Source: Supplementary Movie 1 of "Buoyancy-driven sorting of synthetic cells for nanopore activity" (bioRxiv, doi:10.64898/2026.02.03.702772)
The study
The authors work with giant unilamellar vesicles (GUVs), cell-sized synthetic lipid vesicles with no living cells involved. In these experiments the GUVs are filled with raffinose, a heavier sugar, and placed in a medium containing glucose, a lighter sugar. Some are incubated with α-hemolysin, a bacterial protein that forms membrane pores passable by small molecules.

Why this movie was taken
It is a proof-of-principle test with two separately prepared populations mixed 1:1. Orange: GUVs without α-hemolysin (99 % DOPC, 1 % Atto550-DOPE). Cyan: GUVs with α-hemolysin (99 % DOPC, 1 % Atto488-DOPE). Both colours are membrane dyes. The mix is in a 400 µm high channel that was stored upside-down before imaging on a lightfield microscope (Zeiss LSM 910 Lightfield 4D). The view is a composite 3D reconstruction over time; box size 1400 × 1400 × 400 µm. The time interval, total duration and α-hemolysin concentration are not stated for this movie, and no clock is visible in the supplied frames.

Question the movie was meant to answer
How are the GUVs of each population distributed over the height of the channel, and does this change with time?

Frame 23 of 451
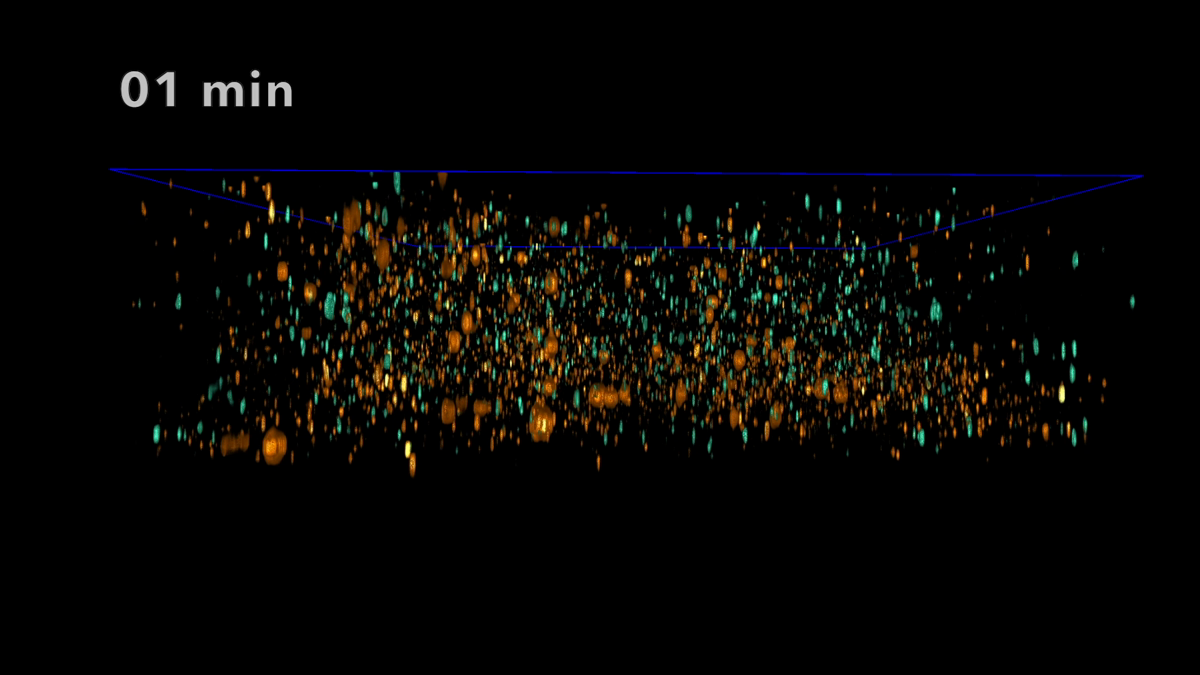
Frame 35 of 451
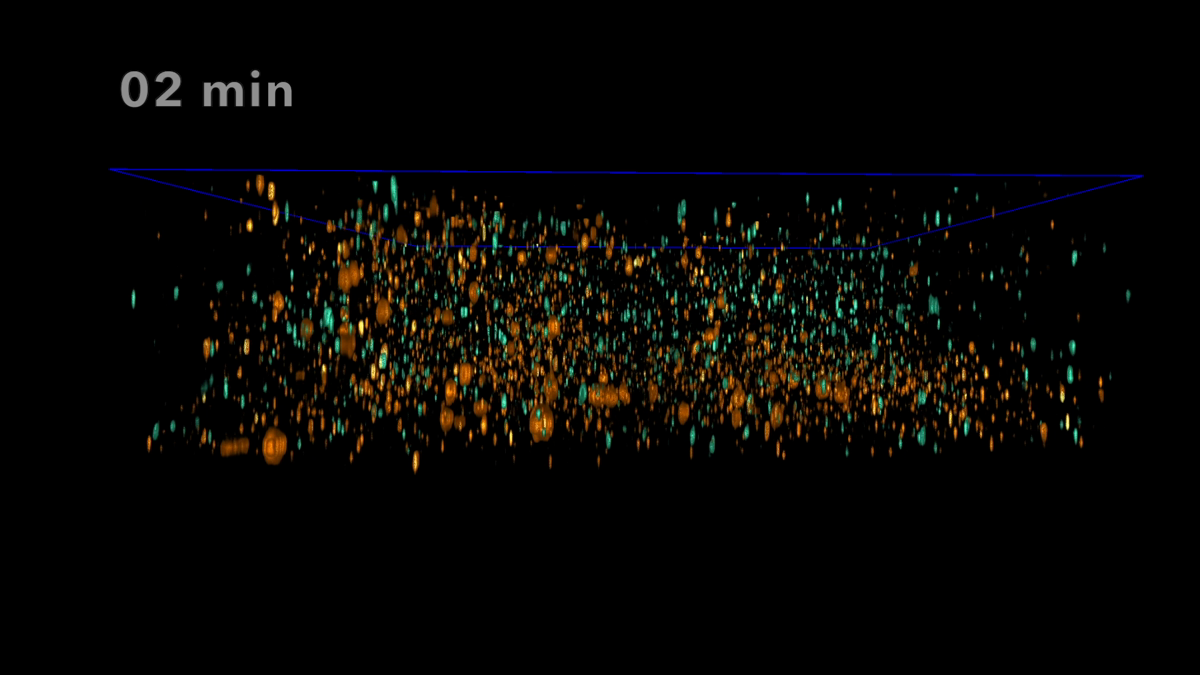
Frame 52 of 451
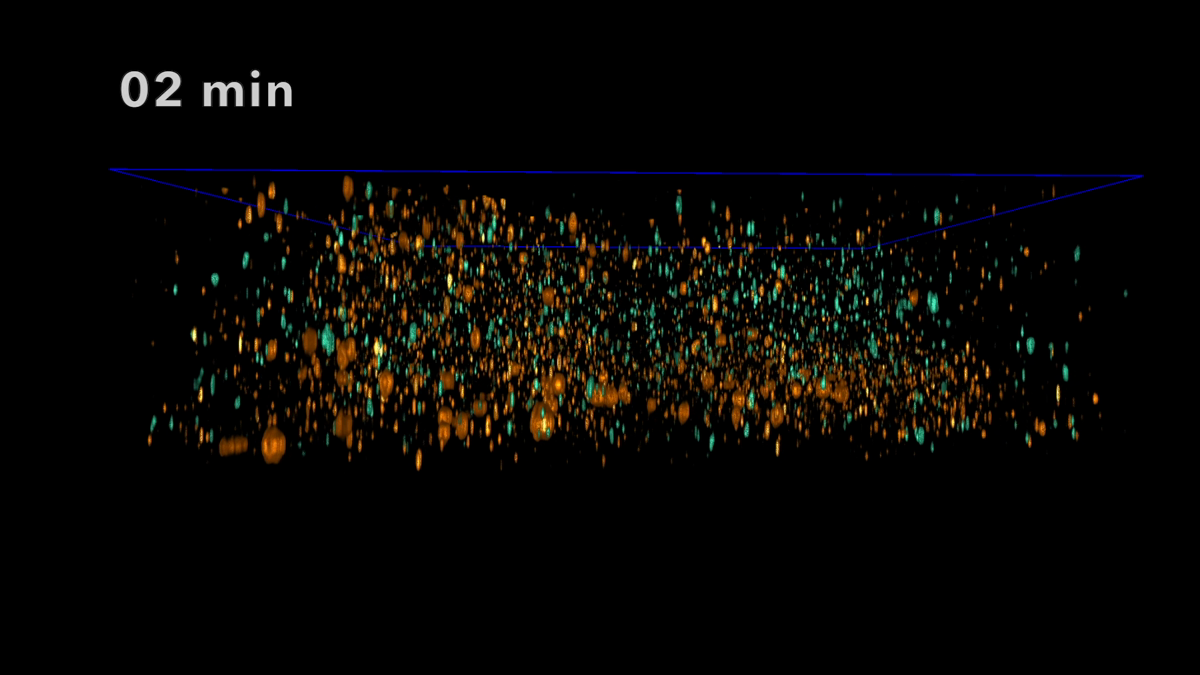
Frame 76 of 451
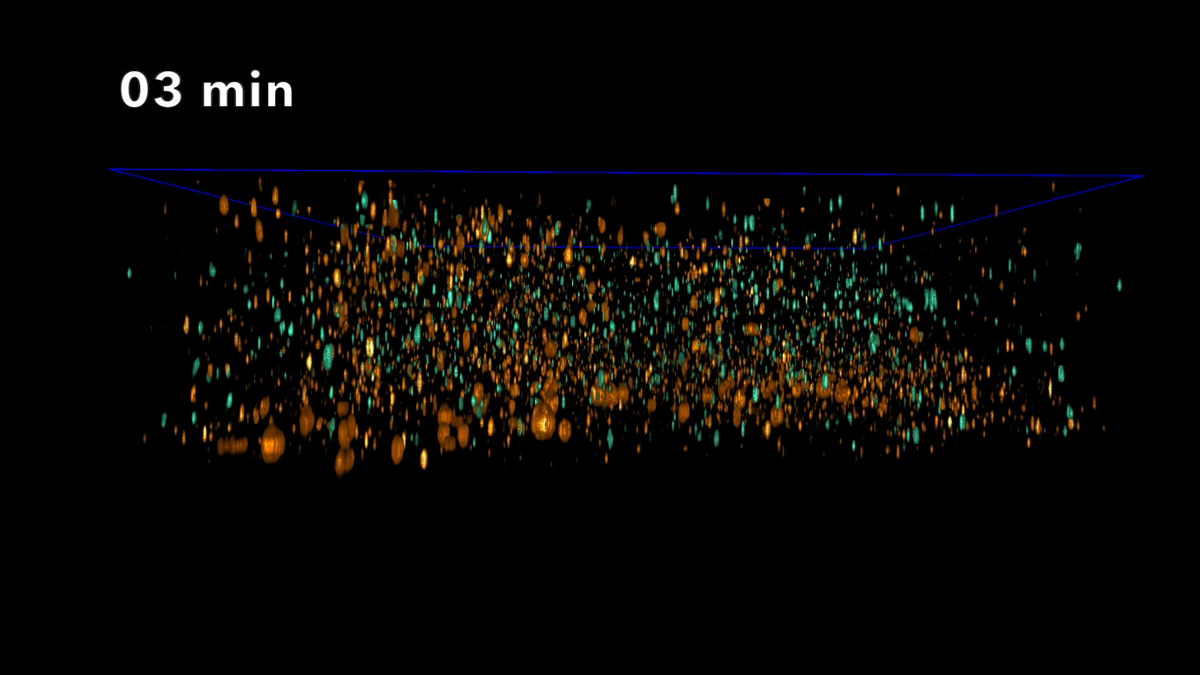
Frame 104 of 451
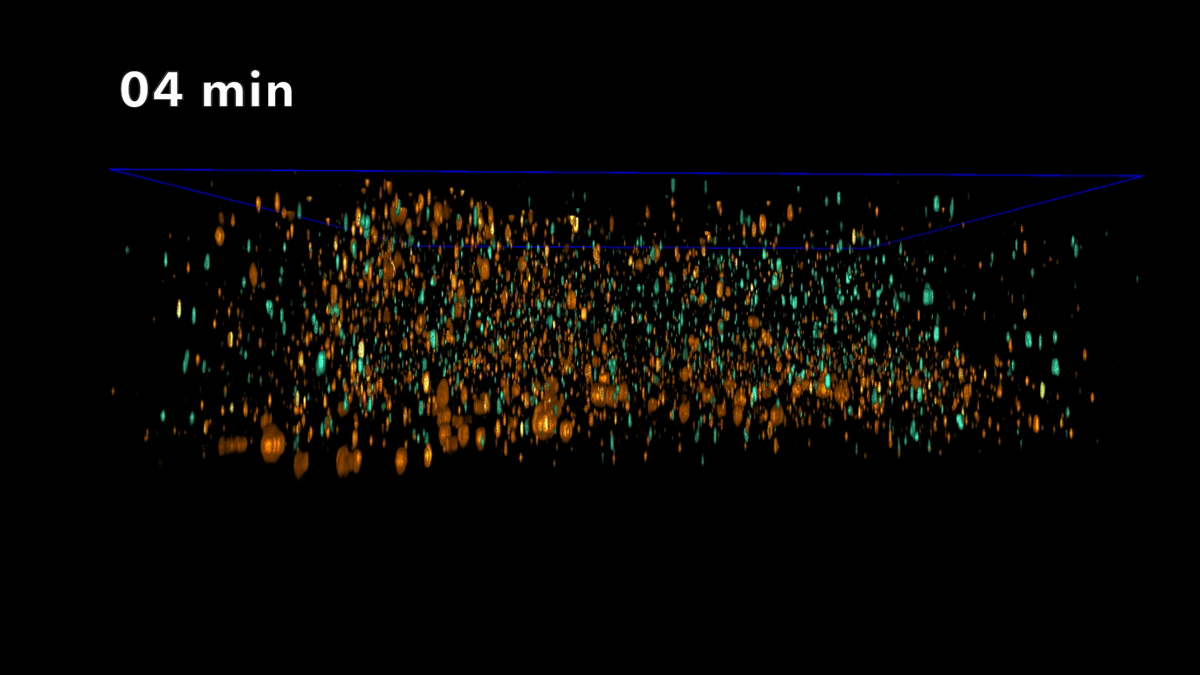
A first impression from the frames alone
A treated GUV brakes sharply while falling and then stays at one height for many minutes: possible single-vesicle record of pore-mediated sugar exchange. Seen: it falls steadily to about frame 65-76, then slows several-fold within a few tens of frames, creeps until about frame 257, and holds its height to the end while still drifting sideways. Continued drift argues against sticking to a surface. Established: sinking speed is proportional to the density difference, so a leaking GUV should slow smoothly. Inference: the height trace may report sugar-exchange kinetics, with no cargo label needed. The caveat is that its fastest fall (about frames 39-52) coincides with a large pore-free cluster passing, so part of the early speed may be wake drag and the braking may be loss of that drag. A vertical density gradient in the medium could also trap it at a neutral level.

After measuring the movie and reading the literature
Sinking vesicle slows as falling neighbours land
One large pore-treated vesicle does sink, brake and then hover above the chamber floor, but it brakes just as heavy pore-free vesicles falling around it land, so its height cannot be read as a clean record of sugar leaking out, and the cause remains untested.

The study asks whether vesicles with pores swap heavy raffinose for lighter glucose and stop sinking. The first reader picked one large treated vesicle that fell, braked and hovered, and asked whether its height records that exchange. The tests that would decide this (cargo dye, true depth, density-matched tracers, dose) cannot be run on these movies, so the cause is untested.

The motion is real, in one vesicle of one movie. Two trackers follow it. It sinks at 33-39 px/min until about frame 52, 22-24 until frame 80, about 6 until frame 150, about 3 until frame 260, then essentially stops. The slowing is a steep drop at 2-2.8 min plus a creep ending near 8 min. Box outline and resting pore-free vesicles place it above the floor, probably by 60-110 um (inference).

Reading this as sugar exchange is not secure. Treated vesicles were incubated before mixing, and the treated population is already not sinking in the first two minutes. Some treated vesicles still sink many minutes later. Braking above the floor also occurs in 14 of 161 pore-free fallers. Yet it occurs in 7 of 36 treated ones (p = 0.07), or 7 of 10 against 14 of 46 of those that slowed (p = 0.03), which leans towards a treated effect, with possible tracking switches.

For this vesicle, five to nine large pore-free vesicles fall past while it sinks fastest, and it slows as they land. A simple wake sum follows its speed (r = 0.93, rank 0.74), dropping from 97 to 9 between peak and slow phases. Among 36 treated fallers, peak speed rises with wake (Spearman 0.48). I judge neighbour drag the likeliest main cause here, about 50 %.

Several measurements go against that. Displaced positions correlate nearly as well (median 0.86), an exponential fits slightly better (R2 0.90 against 0.86), the wake sum peaks after speed begins to fall, and most treated segments near fallers do not sink. Three of seven treated brakers had no falling neighbours and one lost none, so drag is no general explanation. The creep outlasts the main shower. A density gradient in the medium would give the same curve.

The paper shows static heights for treated vesicles, settled counts for pore-free ones and constant-speed modelling. The nearest opened paper describes pore-free vesicles slowing close to a wall (PMC3708946). What remains is one confirmed but confounded trace.

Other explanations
1. Pore-mediated sugar exchange (about 25 % as main cause; perhaps 35 % as contributor to the creep). Needed tests, none possible here: cargo dye, radius scaling, dose. For: smooth decay to zero; hover above the floor; braking above the floor in 7 of 10 treated GUVs that slowed against 14 of 46 pore-free (p = 0.03; 7/36 against 14/161 of all fallers, p = 0.07); 3 of 7 treated brakers had no falling neighbours. Against: treated GUVs were incubated before mixing and the channel stored upside-down; the treated population is already not sinking at 0-2 min (median -3 px/min, upward); 26 of 36 treated fallers never slow in view, some still at 20-35 px/min after 4-14 min, though many tracks are short; one exponential leaves structured residuals.

2. Vertical density gradient in the medium (about 10 %). A linear gradient gives the same exponential approach (established). For: some pore-free tracks also stop high, e.g. x 701 falls at 46 px/min then sits at y 274-289 for 10 min. Against: most large pore-free GUVs seen to stop do so at y >= 378 (32 of 46); treated GUVs fill all heights.

3. Bulk circulation (about 10 %). For: a treated GUV (x 408) brakes then rises to y 242, and a pore-free one (x 766) falls to about y 310 then climbs to 254. Against: the target keeps its height for 6 min.

4. Landing, sticking, wall lubrication (<5 %). Against: hover geometry (inference) and sideways drift, while most settled orange GUVs drift <2 px/min.

5. Tracking or rendering artefact (<3 %). Against: two trackers agree, duplicates removed.

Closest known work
PMC3708946 (opened, matching passages): single sucrose-filled vesicles sinking in glucose, imaged by light sheet; sinking slows near the surface by lubrication and charge repulsion. Same: decelerating single-vesicle sinking traces. Differs: no pores, and braking occurs close to the wall.

Source preprint 10.64898/2026.02.03.702772 (opened): same system and end states, no speed trace.

Left as new: only one confounded trace of a treated vesicle braking above the floor.

Listings only: PMC9780837 (photocontrolled sucrose release from GUVs), PMC10883059 (buoyancy in vesicle adhesion), PMC6519160 (buoyancy in protocells). Eight title/abstract searches showed no paper reading pore exchange from a single vesicle's sinking speed. Drag by falling neighbours is established hydrodynamics (general knowledge, not looked up).

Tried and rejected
- Single sharp brake: rms 3.4 px against 2.1 for an exponential.
- Floor landing: rejected by box geometry and settled orange GUVs (inference).
- Line-of-sight neighbours as flow meter: inconclusive, depth unknown.
- Wake as location-specific driver: not established; 17 % of displaced positions do as well or better.
- Wake as general cause of treated braking: rejected; 3 of 7 brakers had no falling neighbours.
- Braking as a treated-only trait: rejected, 14 of 161 pore-free fallers do it too, although treated ones may do it more. One viewed case (x 766) is clear; crowded ones may be identity switches.
- Decay time against radius: not run; apparent size depends on depth and blur.
- S4 replicate: tracks too short.

